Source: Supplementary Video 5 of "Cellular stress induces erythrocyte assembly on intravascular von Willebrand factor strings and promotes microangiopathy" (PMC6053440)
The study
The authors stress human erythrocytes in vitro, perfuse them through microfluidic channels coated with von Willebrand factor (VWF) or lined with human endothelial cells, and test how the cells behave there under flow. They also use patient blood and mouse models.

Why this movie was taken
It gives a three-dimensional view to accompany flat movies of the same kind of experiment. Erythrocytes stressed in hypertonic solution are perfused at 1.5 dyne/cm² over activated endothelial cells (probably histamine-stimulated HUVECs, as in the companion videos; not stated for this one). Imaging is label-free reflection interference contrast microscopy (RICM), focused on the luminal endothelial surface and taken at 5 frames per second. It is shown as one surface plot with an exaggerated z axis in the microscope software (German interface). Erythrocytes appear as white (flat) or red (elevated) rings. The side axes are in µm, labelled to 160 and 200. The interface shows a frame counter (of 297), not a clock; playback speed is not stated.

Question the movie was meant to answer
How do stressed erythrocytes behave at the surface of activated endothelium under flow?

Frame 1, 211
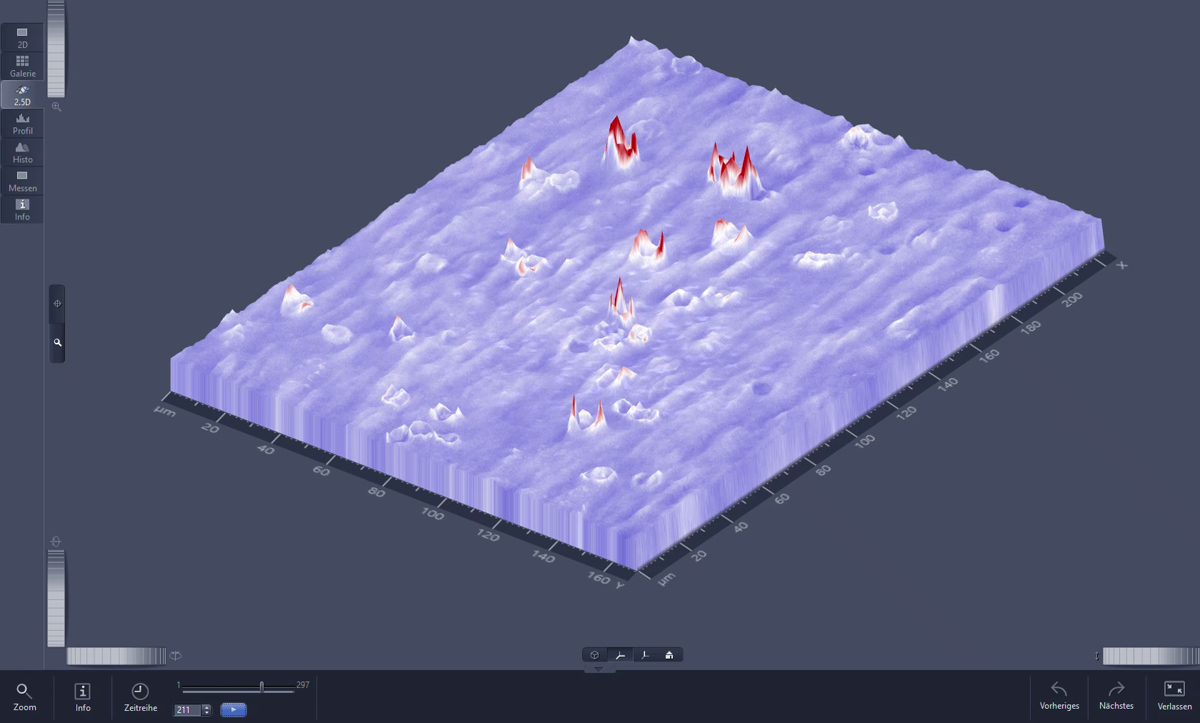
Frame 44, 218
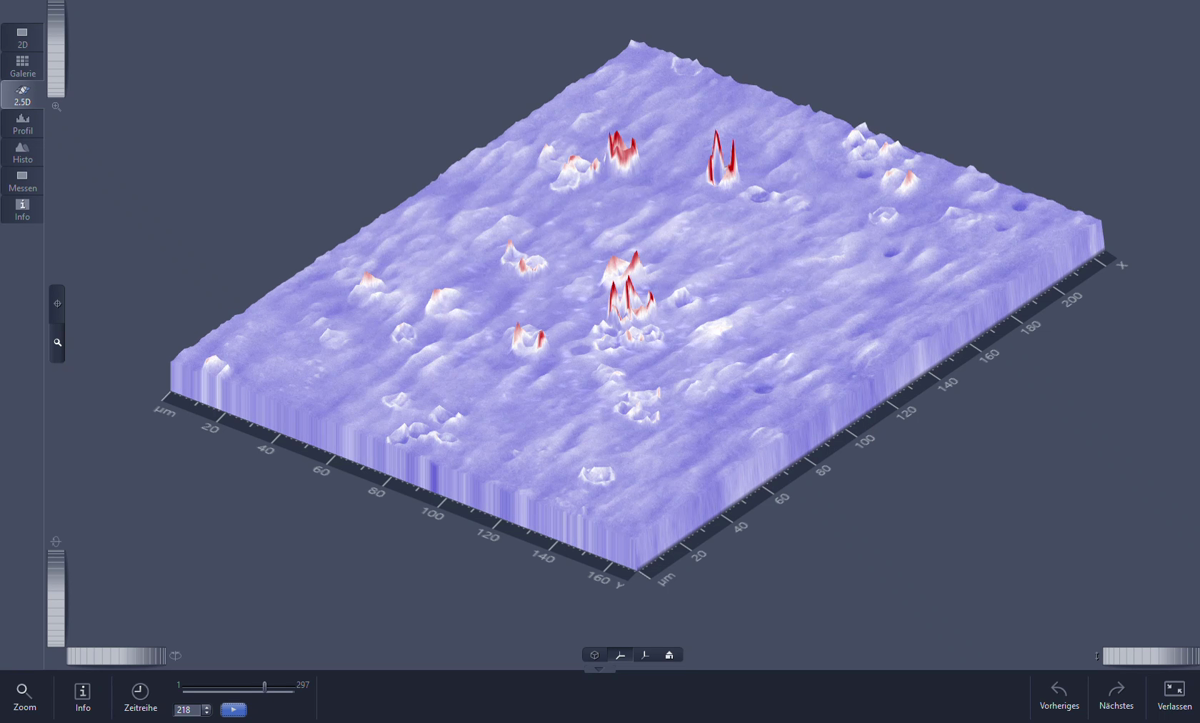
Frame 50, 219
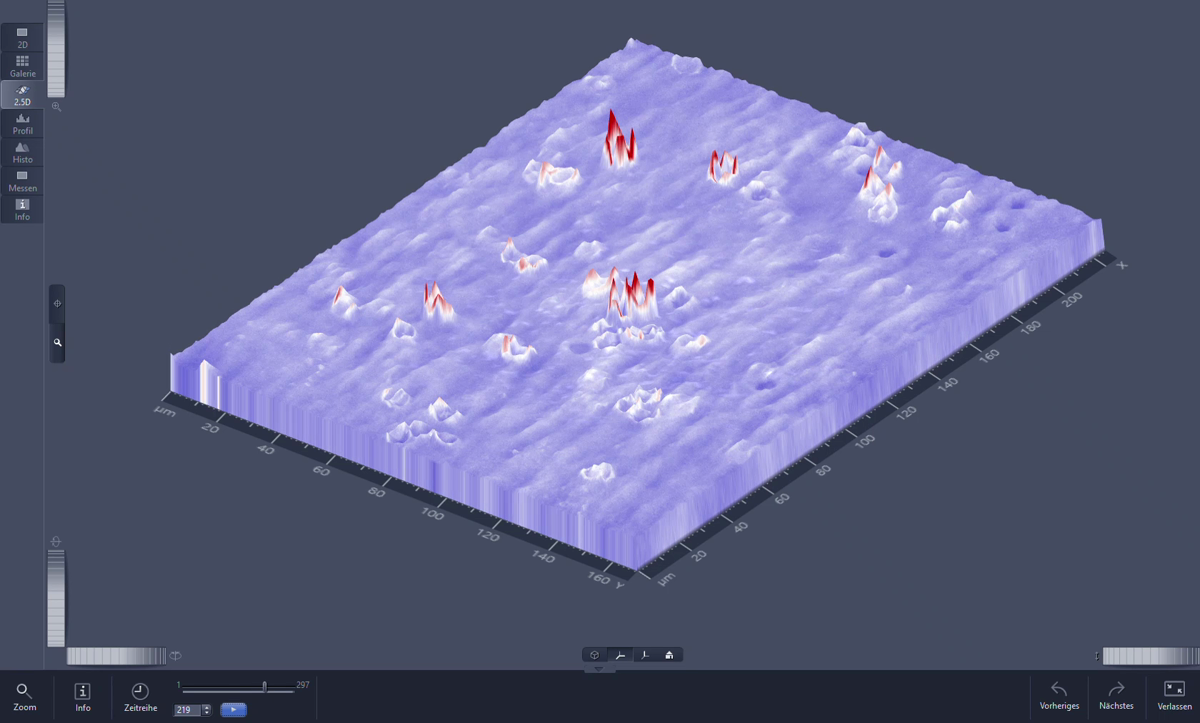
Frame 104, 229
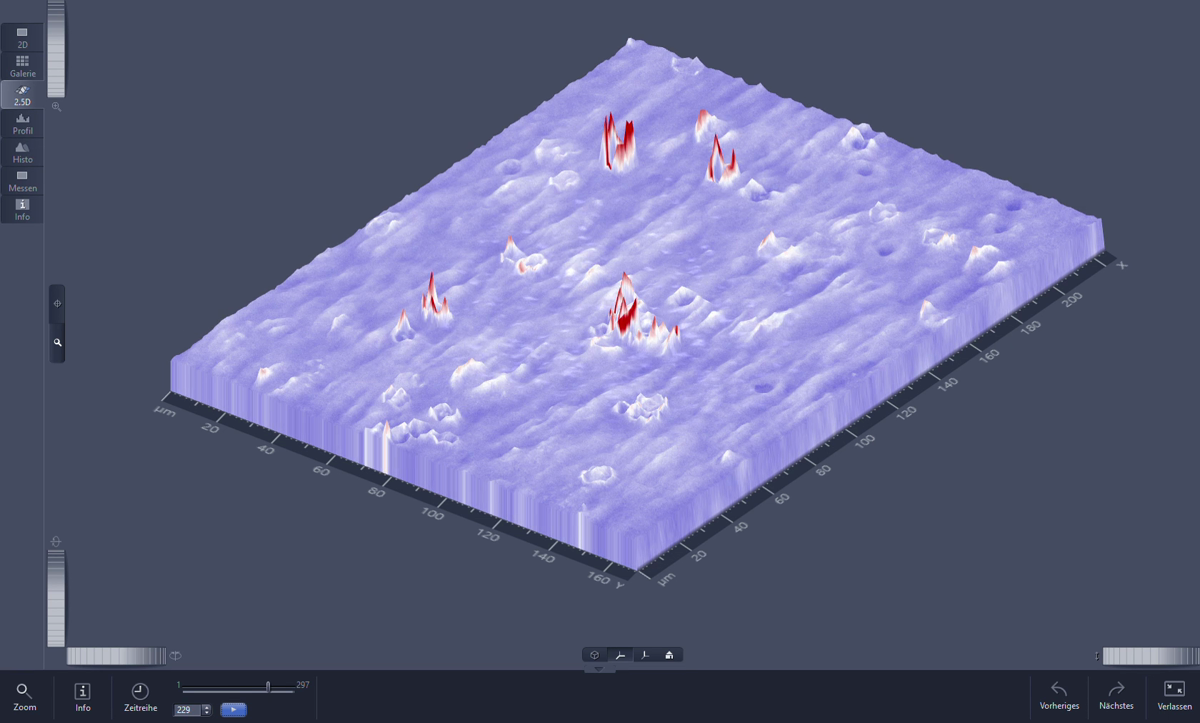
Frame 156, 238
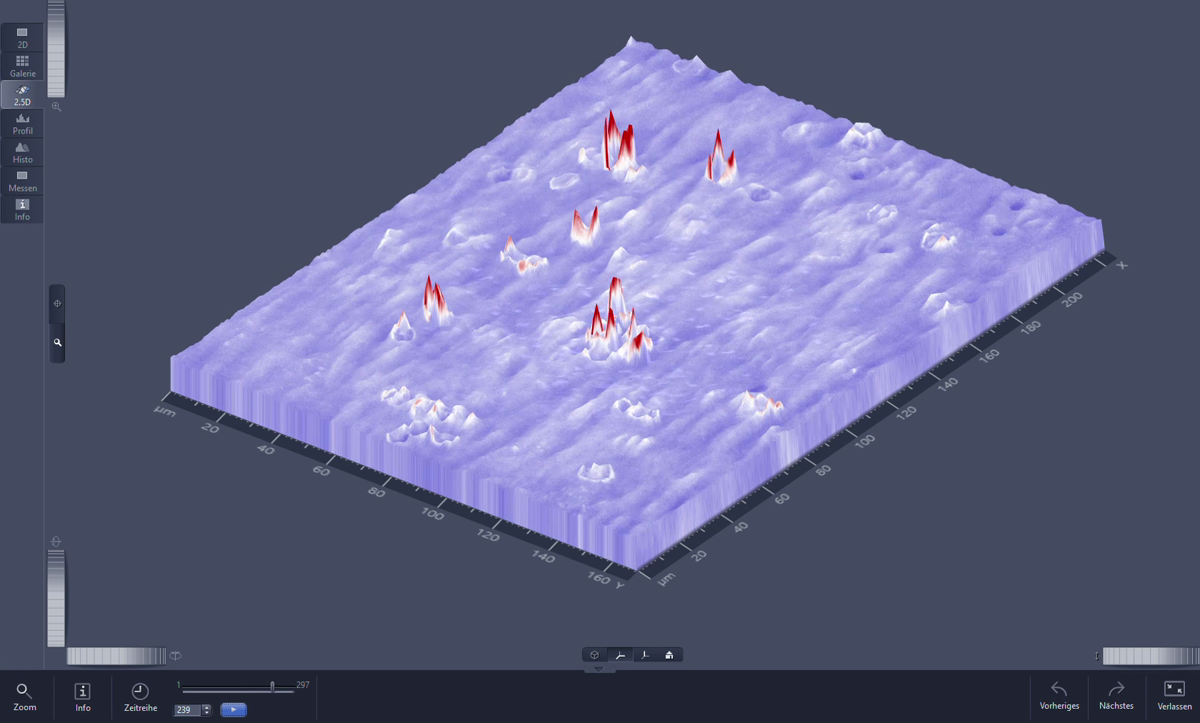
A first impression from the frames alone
Every long-held cell that was lost was flat or low, while the steep, rocking anchors survived repeated contacts. All six losses of cells held since the first frame (about counter 234, 242, 261, 272, 273 and 276) are flat or low rings. The two steep upstream anchors, and the steep left-edge site occupied from 219, are still occupied at 285, although travellers draw up against or pass close by each of them (for example beside the left anchor at 249-251 and beside the left-edge cell at 251 and 281-285). Broad flat contact would usually be expected to hold better, so the direction is unexpected. A guess is that a cell on a compliant tether swings and sheds the load of a collision, whereas a flat cell transmits it straight to its bonds, or is held by many weak non-specific contacts. The earlier summary said posture predicts binding poorly; among long-held cells it may predict survival in reverse. Low cells outnumber steep ones and the total is small, so chance remains possible.

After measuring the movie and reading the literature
Steep-looking red cells are lost too
In a short clip only low-lying red cells seemed to lose their hold, but in the full flat recording of the same field at least 4 of 7 bright, "steep" held cells also let go, one of them a supposed survivor that left about a second after the clip ended.

Not tested: survival per contact, the physical meaning of brightness, and any tether. Losses of dim cells were not checked by eye.

The first reader saw only flat, low erythrocytes being lost while steep, rocking ones survived, and guessed that a compliant tether sheds the load of collisions.

The sightings are largely right. The clip has 75 distinct pictures, about 15 s. Two steep upstream cells stay throughout, a steep left-edge cell stays from 219, and six low rings go.

The rule fails inside the same window. The left-edge cell was included although it arrived at 219; by that standard a steep core cell that docked at about 217 belongs too. It was redder than the right-hand anchor, crept through the core, and was lost at 249-250.

Supplementary Video 6 settles the point. Its control panel has 297 frames and matches Video 5 at three counters, so Video 5 is, by inference, a surface plot of part of that flat recording, with height displaying brightness. There the left-edge "survivor" detaches at 288-291, a bright cell held for nearly 20 s leaves at 98-99, and the left anchor slips about 10 µm at 193-195, the last two without a visible hit. In all, 4 of 7 bright control cells held at least 4 s are seen to be lost; an eighth loss was tracked but not checked.

Automatic tracking gives, for control cells held at least 10 s, 3 of 7 bright and 18 of 28 dim lost, at 0.025 and 0.023 per second (z=0.14). Eye-checking changes the bright count to 3 of 6 cells. In the 15 s window, drawing no steep cell among six losses has a chance of 30-52%.

Some results go the other way. With Annexin V, 4 of 14 bright and 36 of 64 dim tracks end (z=-2.27, or -1.24 with the longer landmark). Two of those four bright endings are false, which strengthens the lean. All pooled settings lean the same way (z=-1.21 to -2.23). But dim tracks break more easily, and first-frame cohorts show no clear difference (p=0.23 or more). A modest advantage for bright cells therefore remains possible, at about one in five.

What is shown is narrow: in this recording, steep appearance does not guarantee survival. The paper passages read call the binding mainly reversible, and PMC5332109 reports detachment and loose versus firm adhesion in a similar system. The pattern needs no new mechanism.

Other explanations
1. Brighter held cells do last modestly longer, about 22%. FOR: Annexin V, 4/14 bright vs 36/64 dim, z=-2.27 (4 s landmark), z=-1.24 (10 s). Pooled, threshold 25: z=-2.23 and -1.29; threshold 32: 13/30 vs 105/165, z=-1.94, and 9/26 vs 61/112, z=-1.21; threshold 40: 8/22 vs 110/173, z=-1.91, and 4/18 vs 66/120, z=-1.80. All pooled values point this way. Two of the 4 bright Annexin V losses are false breaks of one persisting cell, so the corrected bright count is 2/13, which strengthens the lean. AGAINST: dim tracks fragment more easily and were not corrected; first-frame cohorts show p=0.23-0.65 in Annexin V and 0.36-1.0 pooled; anti-Annexin V shows no consistent effect (z=-0.88 to 0.39); many settings, no multiplicity correction, one recording per condition.

2. A compliant tether sheds collision load, about 3%. No test of it was possible: no tether is visible without a label, and contacts were not counted. Against: two bright cells slipped or left without a visible hit.

3. Silent re-occupation of steep sites: unbroken bright rings at 5 fps argue against it within the window; exchange between frames cannot be excluded.

4. Collisions remove flat cells selectively: several flat losses coincide with a traveller (233-235, 241-242, 260, 272), but flat cells also survive hits (low pair 243-246, 254-256, 277-281; front-left group 224-240). Not counted systematically.

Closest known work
PMC5332109, opened in part, is the nearest: calcium-loaded erythrocytes on histamine-activated HUVEC bind VWF strings, some detach, and firm versus loose adhesion is scored. Same kind of system and reversible binding; the passages read do not relate posture or RICM brightness to survival. Nothing established here remains as new beyond it: the posture rule fails, and the weak brightness trend is unproven.
PMC6053440, opened: the source paper.
PMC4928115, abstract only: tether breakage gives neutrophils a forward microjump; it resembles the anchor's slip, but cell, receptor and shear differ and no tether was seen here.
PMC8659663, abstract only: classifies shapes of adhered sickle cells; the opening shown has no posture-survival test.

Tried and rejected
Fixed-site occupancy was ambiguous in the crowded core, so montages were used. The first frame-difference script ran out of memory and was rerun. Thresholds 25, 32 and 40 and landmarks of 20 and 50 frames were all run. Tracker errors found by eye: two false breaks of one bright Annexin V cell, one anchor slip scored as a loss, and the left-edge loss missed. Heparin had too few held cells. Per-contact survival was planned and not measured. One literature search on collisions found nothing relevant.

